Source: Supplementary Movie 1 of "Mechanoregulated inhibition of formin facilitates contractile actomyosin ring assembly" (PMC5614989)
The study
The authors mix purified proteins, without cells, to mimic the membrane-bound protein clusters (nodes) from which the fission yeast contractile ring is built. Beads 1 µm wide carry either the actin assembly factor formin Cdc12 or the motor myosin-II Myo2, and are placed in a flow chamber with actin monomers, profilin, ATP and methylcellulose.

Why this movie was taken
It is a main example of the two bead types filmed together. Dual-colour TIRF microscopy: green is fluorescently labelled actin (rabbit muscle), red is SNAP549-labelled Cdc12; the beads themselves also autofluoresce. The yellow circle marks the formin bead, the white circle the myosin bead, and the yellow arrowhead the pointed end of the actin filament. Single panel, 10 s between frames, clock at top left (apparently min:s). No scale bar is visible in the supplied frames. The movie ends with drawn traces of the tracked bead centres on black, which are not microscope images.

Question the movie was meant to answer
How do the actin filament and the two beads behave over time when formin and myosin beads share a chamber?

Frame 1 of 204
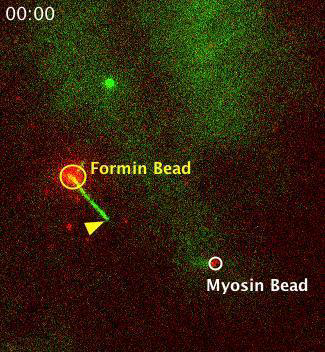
This is a stripped-down version of the contact between two cytokinesis nodes: Cdc12 on one bead builds actin, and Myo2 on the other can bind and pull it. In other work, formin's paired FH2 domains hold the growing barbed end while its FH1 domains feed in profilin-actin, so subunits are added at the bead and the pointed end is pushed outward. Myo2 uses ATP to move toward barbed ends, so a myosin bead that catches such a filament should be drawn toward the formin, or draw the formin toward itself, depending on which bead is freer. Methylcellulose keeps the filament near the glass, where TIRF can see it. The test is whether these two activities alone produce capture and movement, and whether formin keeps elongating under pull.

At time zero, formin has already assembled a short, straight actin filament, anchored at the Cdc12-labelled bead with its marked pointed end free. The filament extends roughly toward the myosin bead but stops well short, leaving a gap about twice its length, so no link between the beads is visible. The myosin bead's own signal is probably autofluorescence; the faint actin haze beside it does not resolve into a filament. One frame cannot show whether elongation is under way.

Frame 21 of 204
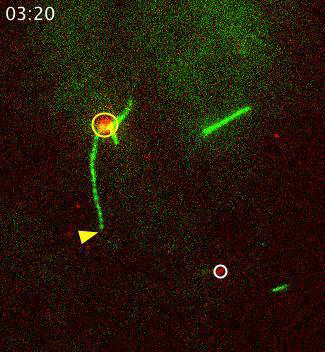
Formin on the bead is elongating its actin filament, which roughly doubles in length over 200 s at a fairly even pace. The pointed end stays in nearly the same area while the Cdc12 bead shifts away from it. So here growth goes mostly into separating the bead from a lagging pointed end, rather than pushing that end outward as the first note implied. Probably drag or transient sticking in methylcellulose holds the filament while insertion at the bead drives it back, though diffusion could contribute. The filament's changing curves, strongest at 02:10, fit thermal bending or mild compression.

The bead also carries a second filament by 00:30 and another short one by 02:50, consistent with several active formins on its surface. Loose filaments elsewhere probably nucleated in solution or were released.

The myosin bead barely moves and has no visible link to the formin's filament. The beads end farther apart, so myosin pulling explains none of this movement.

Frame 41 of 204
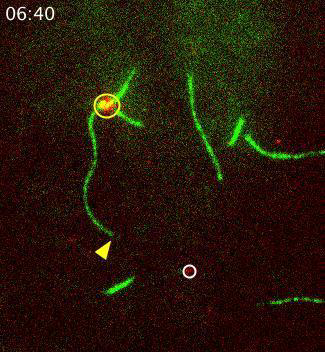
Formin is still elongating the marked filament, whose contour grows by a little over a third, but not steadily. Growth stalls from 03:20 to about 04:20, then resumes at close to its earlier pace. Since nothing links the filament to Myo2, elongation can evidently pause without any pull. From 04:20 to 05:00 the two ends separate little while the filament bows, so most new length is stored as bend. The Cdc12 bead then moves away from the pointed end, and by 06:40 the filament is S-shaped. This supports mild compression of a filament held back by drag or sticking, though thermal bending could contribute. The bead's two side filaments also lengthen and swing around, so several sites probably remain active.

A free filament, if it is the same one throughout, roughly doubles and looks brighter than the marked one. In other assays, formin-elongated filaments are often dimmer because labelled actin is poorly incorporated through profilin and FH1.

The myosin bead shifts toward the pointed end, mostly before 03:50, then holds nearly still from 05:00. A gap without visible actin remains, so diffusion or flow explains this approach better than Myo2 pulling.

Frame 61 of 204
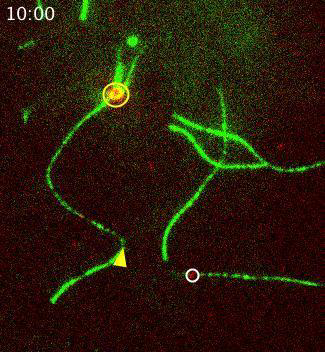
Cdc12 keeps elongating the marked filament, whose contour grows by roughly 45% while its end-to-end span increases only slightly. The formin bead drifts away mainly before 07:50 and then barely moves. Growth after that feeds a broad bow, again suggesting a drag-held filament under mild compression. The pointed end shifts modestly toward the myosin bead.

The filament is dimmer and more broken toward its pointed end, as expected if older subunits have bleached longer and fresh actin enters at the bead. Three side filaments are visible on the bead by 09:30, supporting multiple active formins.

A different, faint filament, entering from beyond the field, approaches the Myo2 bead by 08:50 and overlaps it at 10:00, its tip apparently extending just past. This is the first visible actin contact candidate, but the bead hardly moves, so capture is unproven. The marked filament still falls short of Myo2. Its pointed end now meets or crosses a lengthening free filament, probably by chance overlap.

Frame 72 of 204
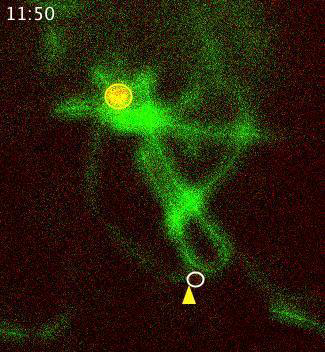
The formin-built filament now appears to reach the Myo2 bead for the first time, giving the motor its first opportunity to capture it. Its pointed end first swings away, then returns, and between 11:30 and 11:50 crosses most of the remaining gap. The filament probably swung or was drawn across rather than growing there, because its visible contour gained only about 6% from 10:00 to 11:30. That is roughly half the earlier pace, before Myo2 could pull on it, although the fading pointed end may hide some growth. Neither bead moves appreciably, so contact is supported but pulling is not yet shown; defocus at 11:50 blurs the contact.

A brighter filament, not rooted on formin, lies across the Myo2 bead by 11:00. The part leading away from the bead toward formin lengthens while the other end curls into a loop by 11:30. Myo2 may be sliding it, but growth at a free end and bending could look similar.

The Cdc12 bead gains more short filaments, consistent with further active formins, while bright free filaments also gather against it.

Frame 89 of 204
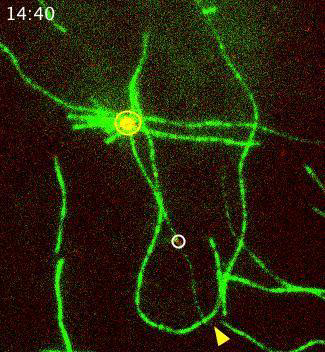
Myo2 has captured the formin-built filament and is now pulling the two beads together. With the filament stretched between them, their separation falls by about a third after 12:20. The myosin bead makes the first jump by 12:50, the Cdc12 bead does most of the moving between 13:20 and 14:10, then the myosin bead advances again. Meanwhile the pointed end emerges behind the Myo2 bead and its tail lengthens, as expected if the motor walks toward the formin-held barbed end. Flow would not readily draw the beads toward each other along one filament. In a companion control, chemically inactivated Myo2 holds formin's filament but draws nothing in, and the filament grows into a large loop.

From 12:50 the filament's total visible contour barely changes, well below its pace before 10:00, so Cdc12 elongation may have slowed under tension. It had begun to slow before contact, however, and bright actin sometimes hides the faint tail, so tension is not the only possible cause.

A brighter filament also crosses the Myo2 bead around 13:20–14:10. Its end retreats toward the bead and then separates, probably slid and released by Myo2. The beads keep approaching afterward, so the marked filament is the likelier load-bearing link.

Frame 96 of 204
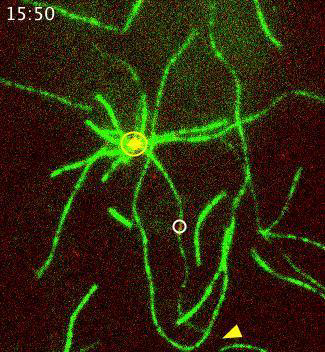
Myo2 draws the two beads together again, but then the pull gives way to slack. Their separation falls by about a quarter, mostly by 15:00 while the linking filament is still nearly straight. The Cdc12 bead moves most and the myosin bead follows. At 15:10 the filament bows and passes to one side of Myo2 with a small gap, so the motor's grip has loosened and may briefly have been lost. The beads close only slightly more by 15:20, then their distance just fluctuates. By 15:30 the filament meets the bead again, and by 15:40–15:50 it still arcs between the beads, under little tension.

The faint pointed-end tail behind Myo2 lengthens by more than the segment between the beads shortens. Total visible contour therefore gains about a tenth, nearly all after 15:00. This pace at least matches formin's before 10:00, so Cdc12 probably resumed elongating as the pull relaxed; an end hidden earlier under bright actin could exaggerate the change. The brighter, probably newer, formin-side actin now reaches close to Myo2, as expected if the motor walks toward the barbed end. The slack could come from formin supplying filament faster than Myo2 takes it up, but the sideways gap at 15:10 points first to weakened motor binding.

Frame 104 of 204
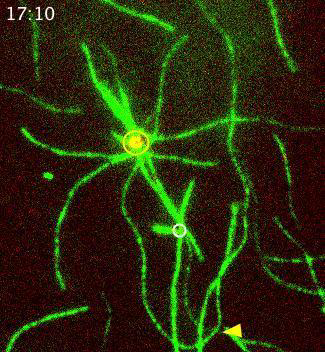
The Myo2 bead stops gaining on formin but begins to gather more actin. The beads stay about as far apart as before, with no movement beyond small fluctuations, although the link loses some of its bow by 16:20. The faint tail still leads from Myo2 toward the marked pointed end, so the original filament probably remains attached.

From 16:30 a bright filament or bundle reaches out from the formin bead, running just past the Myo2 bead at 16:40–17:00 and meeting it at 17:10. It hides the original link, so elongation cannot be judged here. Another bright filament trails from Myo2 by 17:00, and short ones radiate from it at 17:10, as expected if many motors bind passing filaments. Chance overlap or crowding by methylcellulose, which can bundle actin, could also contribute.

The pause may reflect slack, weakened grip or filaments pulling in different directions. The bright filaments' polarity is unknown, so this new connection need not be productive.

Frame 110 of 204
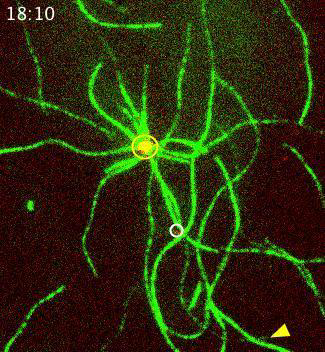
Myo2 resumes pulling, but only weakly, while it appears to slide other filaments past itself at speed. The beads keep their distance until 17:40, when the links between them are bowed. By 17:50 the links are straighter and the separation has dropped by about a tenth, mostly because the Cdc12 bead moved, as expected if Myo2 took up slack and then pulled. The distance then only fluctuates. The bright connection resolves into at least two filaments converging on Myo2, so the load may now be shared.

Between 17:20 and 17:40, the leading end of a bright filament beside Myo2 advances roughly one bead separation, far faster than any growth seen here. Sliding by the motor, pointed end first, probably explains this, though drift could contribute. The filament then meets Cdc12's side filaments, where entanglement or methylcellulose bundling may resist further movement. A short filament lies detached below Myo2 from 17:50, perhaps run off the motors.

The faint original tail persists, but its end is too indistinct to judge elongation.

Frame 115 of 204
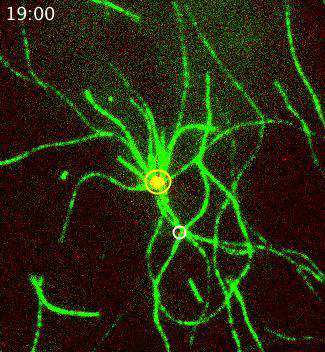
Myo2 now pulls strongly, and the pause gives way to a sustained approach. The beads' separation falls by nearly 40%, slowly until 18:40 and then more than twice as fast. Almost all the movement is by the Cdc12 bead, while the Myo2 bead stays nearly in place, perhaps anchored by the several filaments now converging on it or by sticking to the glass.

Formin's side filaments sweep back away from Myo2, as viscous drag would produce on filaments rooted to a bead being towed. A loose actin speck drifts a different way and a short free filament merely tumbles near Myo2, which argues against bulk flow.

The filaments linking the beads draw together into one thick connection by 18:40. Joint loading of parallel filaments could explain the faster approach, though methylcellulose may also bundle them. The marked pointed end is last indicated at 18:20. With its tail faint and tangled, neither continued elongation nor which filament carries the load can be resolved.

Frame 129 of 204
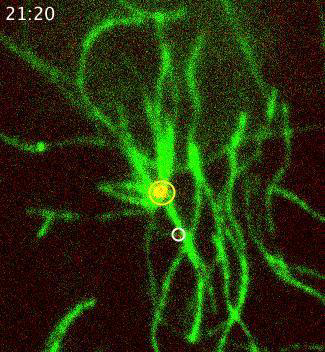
Myo2 loses its grip on the thick connection, and formin slips back before being drawn closer again. The connection still meets the motor bead at 19:20, but by 19:50 it has moved off to one side and the bead separation has grown by about 10%. By 20:10 only a faint link leaves Cdc12 and passes beside Myo2, while short bright pieces lie loose nearby. The filaments probably slid off the motors or broke under load, so the earlier shared link was not durable. Release at the formin end is another possibility: for formins mDia1 and mDia2, tension greatly speeds dissociation [PMC5969902].

The Cdc12 bead then approaches, slowly at first while little actin touches Myo2, so diffusion could explain that part. Actin meets the motor bead again by 20:40, and the fastest step follows between 20:50 and 21:00, as expected after recapture. The beads end nearly a fifth closer than at 19:00. Myo2 barely moves even when little actin touches it, which favours sticking to the glass.

Several of formin's side filaments lengthen by 20:10, consistent with continued assembly. Defocus thickens all actin at 21:20, so the apparently restored link is uncertain.

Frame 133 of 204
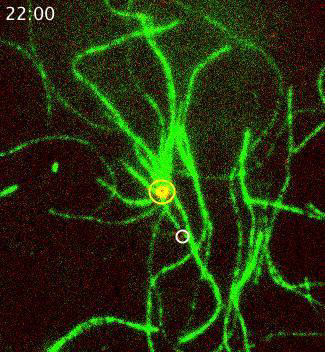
Myo2 contacts formin's actin only intermittently and produces no net pull. With focus restored at 21:30, the thick connection proves to run just beside the motor bead with a gap. It touches the bead at 21:40, swings clear at 21:50, and meets its edge again at 22:00, so the link that seemed restored at 21:20 was at best transient. The beads end about a tenth farther apart, mostly after 21:40 and through a small shift of Myo2, while the Cdc12 bead hardly moves. Few engaged motors and thermal wobble of the filaments would explain this; whatever holds formin in place is probably sticking or its own tangle of actin. Myo2's shift also means that it is not firmly fixed to the glass.

The connection thins as its strands separate, and by 22:00 a faint filament leads from Cdc12 directly to Myo2, a possible new capture. On formin's far side, a bright neighbouring filament joins the bead's filaments, probably bundled by methylcellulose crowding. This crowding hides any elongation.

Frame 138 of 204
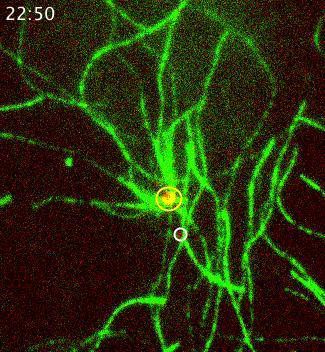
Myo2 regains a usable hold, and the beads draw together again: their separation falls by nearly a quarter, mostly after 22:20. The Cdc12 bead supplies about four-fifths of the net approach, while Myo2 shifts only slightly. The approach comes in steps, closer at 22:30, a small slip back at 22:40, then closer again at 22:50, as expected if a few motors bind and release under load.

The thick connection meets Myo2 at 22:10–22:20 with little closing. By 22:30 it lies clear of the bead while a thinner filament still leads from Cdc12 toward Myo2, supporting the possible new capture seen at 22:00. By 22:40 the thick connection lies across the motor bead again, so several filaments may share the later pull. Diffusion could contribute to the fluctuations, and a loose actin speck does not follow formin's path, making bulk flow unlikely.

Beyond Myo2, the filaments cross and overlap, hiding whether pointed ends pass behind it or Cdc12 continues elongating them.

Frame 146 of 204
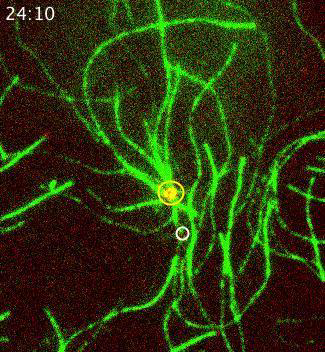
Myo2 loses ground: formin slips back from the motor bead and only part of the distance is recovered. The beads stay close until 23:00, separate by about a quarter by 23:30, then regain about a tenth by 24:10, ending roughly 12% farther apart than at 22:50. Most of the retreat is by the Cdc12 bead, toward its own splayed filaments, which probably act as an elastic or drag-bearing tether once the motors loosen.

Contact alone evidently does not ensure traction, because actin still meets Myo2 at 23:20–23:30 during the slip. At 23:40 a bright connection overlies the bead, which fits the modest recovery, but by 24:10 it runs beside Myo2 with a gap.

The bright tail beyond Myo2 shortens by about half by 23:30. Backward slip, breakage or sliding of an oppositely oriented filament could each explain this; its polarity is unknown. Another bright filament now ends near Myo2, and this crowding still hides any elongation along the link.

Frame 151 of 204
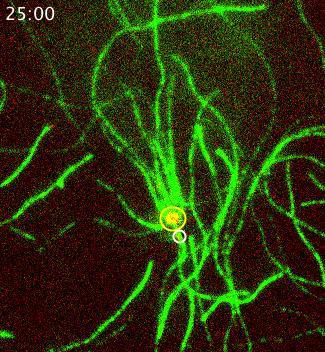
Myo2 regains a firm grip and pulls formin in by more than half the remaining distance, the tightest approach so far. At 24:10 the bright connection runs beside the motor bead. By 24:20-24:30 thick actin from Cdc12 lies across it, yet the separation does not change until after 24:30. Closing then comes in two abrupt steps, by 24:40 and by 25:00, with a hold between. Engagement before movement suggests that slack was removed, or that enough motors had to bind to overcome the tether on formin's far side; stepwise release of that tether is also possible.

The Cdc12 bead makes most of the movement, with a small sideways shift of Myo2 in the first step. Formin's other filaments gather into a narrower trailing brush, as towing against drag would produce. Several free filaments nearby drift the opposite way, so bulk flow is unlikely. The beads may now be almost touching, leaving too little visible link to judge elongation, and overlapping actin beyond Myo2 hides whether filaments emerge there.

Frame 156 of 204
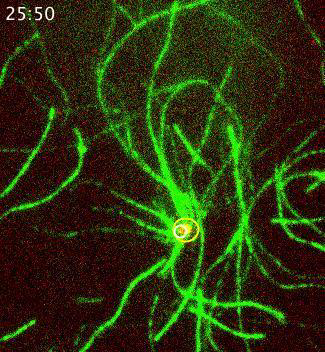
Myo2 completes the approach: the two beads come together until they overlap in projection, and then stay that way. Their centre separation falls by roughly 70%, in a large step by 25:10 and further closing by 25:30, then changes little. Cdc12 does most of the moving, while Myo2 appears to shift slightly toward it only after 25:20. This is where a motor walking to the formin-held barbed end should finish, because it has run out of track. The overlap probably means that one bead partly rides over the other, although Cdc12's bright label now swamps Myo2's faint signal, so the last part of the closing is less certain. It also shows that the beads still had room to close at 25:00.

Formin's trailing brush persists, and its side filaments fan out more widely by 25:50, as expected once towing stops. Beyond Myo2, filaments leave the joined beads and bow apart into a loop by 25:40. Continued elongation against a tangled junction could buckle them, as could simple slack. Crowding still prevents a length measurement, and 20 s of stability cannot distinguish motor holding from entanglement or sticking.

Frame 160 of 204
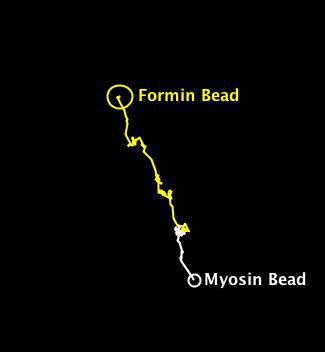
Myo2 and Cdc12 remain together with no slip back, unlike after earlier approaches. By 26:00 the last marked offset closes, and the two markers coincide until 26:20. Two solid beads cannot share one position, so either one sits on the other or Myo2's faint signal is lost in the glow of labelled Cdc12, which would make the tracker follow formin for both. Close association is secure; exact superposition is not. Formin's trailing bundle separates into several strands, while filaments on the far side keep their loop. Nearly a minute together fits a motor at the end of its track, but entanglement or sticking could also hold the pair.

The drawn tracks summarise the convergence from capture onward; the earlier separation is missing. Formin covers roughly three quarters of the net approach. Myo2 contributes mainly early, then jitters in place, perhaps stuck or tethered. Formin's knots and reversals match the pauses and slips, which probably reflect repeated motor engagement and release, yet net contraction. In the current model for fission yeast, nodes likewise merge into the ring by search, capture, pull and release [PMC10890238]. The tracks give bead positions only, so whether tension slowed Cdc12's elongation remains unresolved.

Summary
Cdc12 assembles actin at its bead and Myo2 pulls on that actin, so together they act as a minimal capture-and-pull machine. From 00:00 to about 10:00, the marked filament lengthened about fourfold, with a stall at 03:20–04:20. It bowed and its pointed end lagged, so growth often moved the formin bead or was stored as bend, and the two beads did not converge overall. The filament reached Myo2 around 11:50, mainly by swinging across the gap. After 12:20, the beads approached each other while the pointed end emerged behind Myo2, as expected for a motor walking toward the formin-held barbed end. The link went slack from 15:10, and approach paused from about 15:20 to 17:40. Pulling then strengthened to 19:00, followed by slipping, probable recapture by 20:40, renewed approach after 22:20 and another slip by 23:30. The last pull began after 24:30. The beads overlapped by 25:30 and stayed together through 26:20. Formin supplied about three quarters of the net approach.

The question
The movie answers bead behaviour clearly but filament behaviour only partly. Without a link, the beads did not converge (00:00–11:40). After contact at 11:50 (frame 72), they drew together along the filament (frames 75–91), then advanced by pauses, slips and renewed pulls until they overlapped (frames 152–159). The drawn tracks (frame 160) summarise this approach. The filament clearly elongated before capture, then passed through or beside Myo2 as the pointed end moved out behind it. Its visible contour barely grew from 12:50 to 15:00, then gained about a tenth by 15:50 while the link was slack. Faintness and crowding hide its later length. This is one bead pair, but a second pair in a companion movie also captures and closes. In the companion control with inactivated Myo2, the bead holds the filament without drawing formin in, so the pull depends on motor activity.

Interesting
First, Cdc12 elongation nearly stopped during the first pull and recovered as the link slackened. Formin may sense tension, which would stop growth from cancelling contraction. The study's supplementary table agrees: median rates are 9.6 subunits per second during search, 2.8 during pulling and about 10 after dissociation. From this filament alone my confidence is low, because growth also stalled at 03:20–04:20 and slowed before contact, when Myo2 was not pulling, and the pointed-end tail is faint. In the inactivated-Myo2 control the held filament more than triples in length, which supports tension rather than binding as the brake. Kymographs of single filaments under known force would test it.

Second, contact did not guarantee traction: formin retreated by 23:30 while actin still met Myo2. Too few motors may have been engaged, or formin's splayed filaments may have acted as an opposing tether. The slip is clear, but its cause is uncertain. Varying Myo2 density, or severing the trailing filaments with a laser, would separate these.

Third, brighter filaments not evidently built by formin crossed Myo2, and one advanced rapidly at 17:20–17:40, far faster than formin growth. Myo2 may slide bystander actin, which could compete with formin's filaments or share the load. I am moderately confident of sliding, but drift remains possible. Polarity-marked filaments and ATP-free or inactive-motor controls would help, as would varying methylcellulose to test bundling.

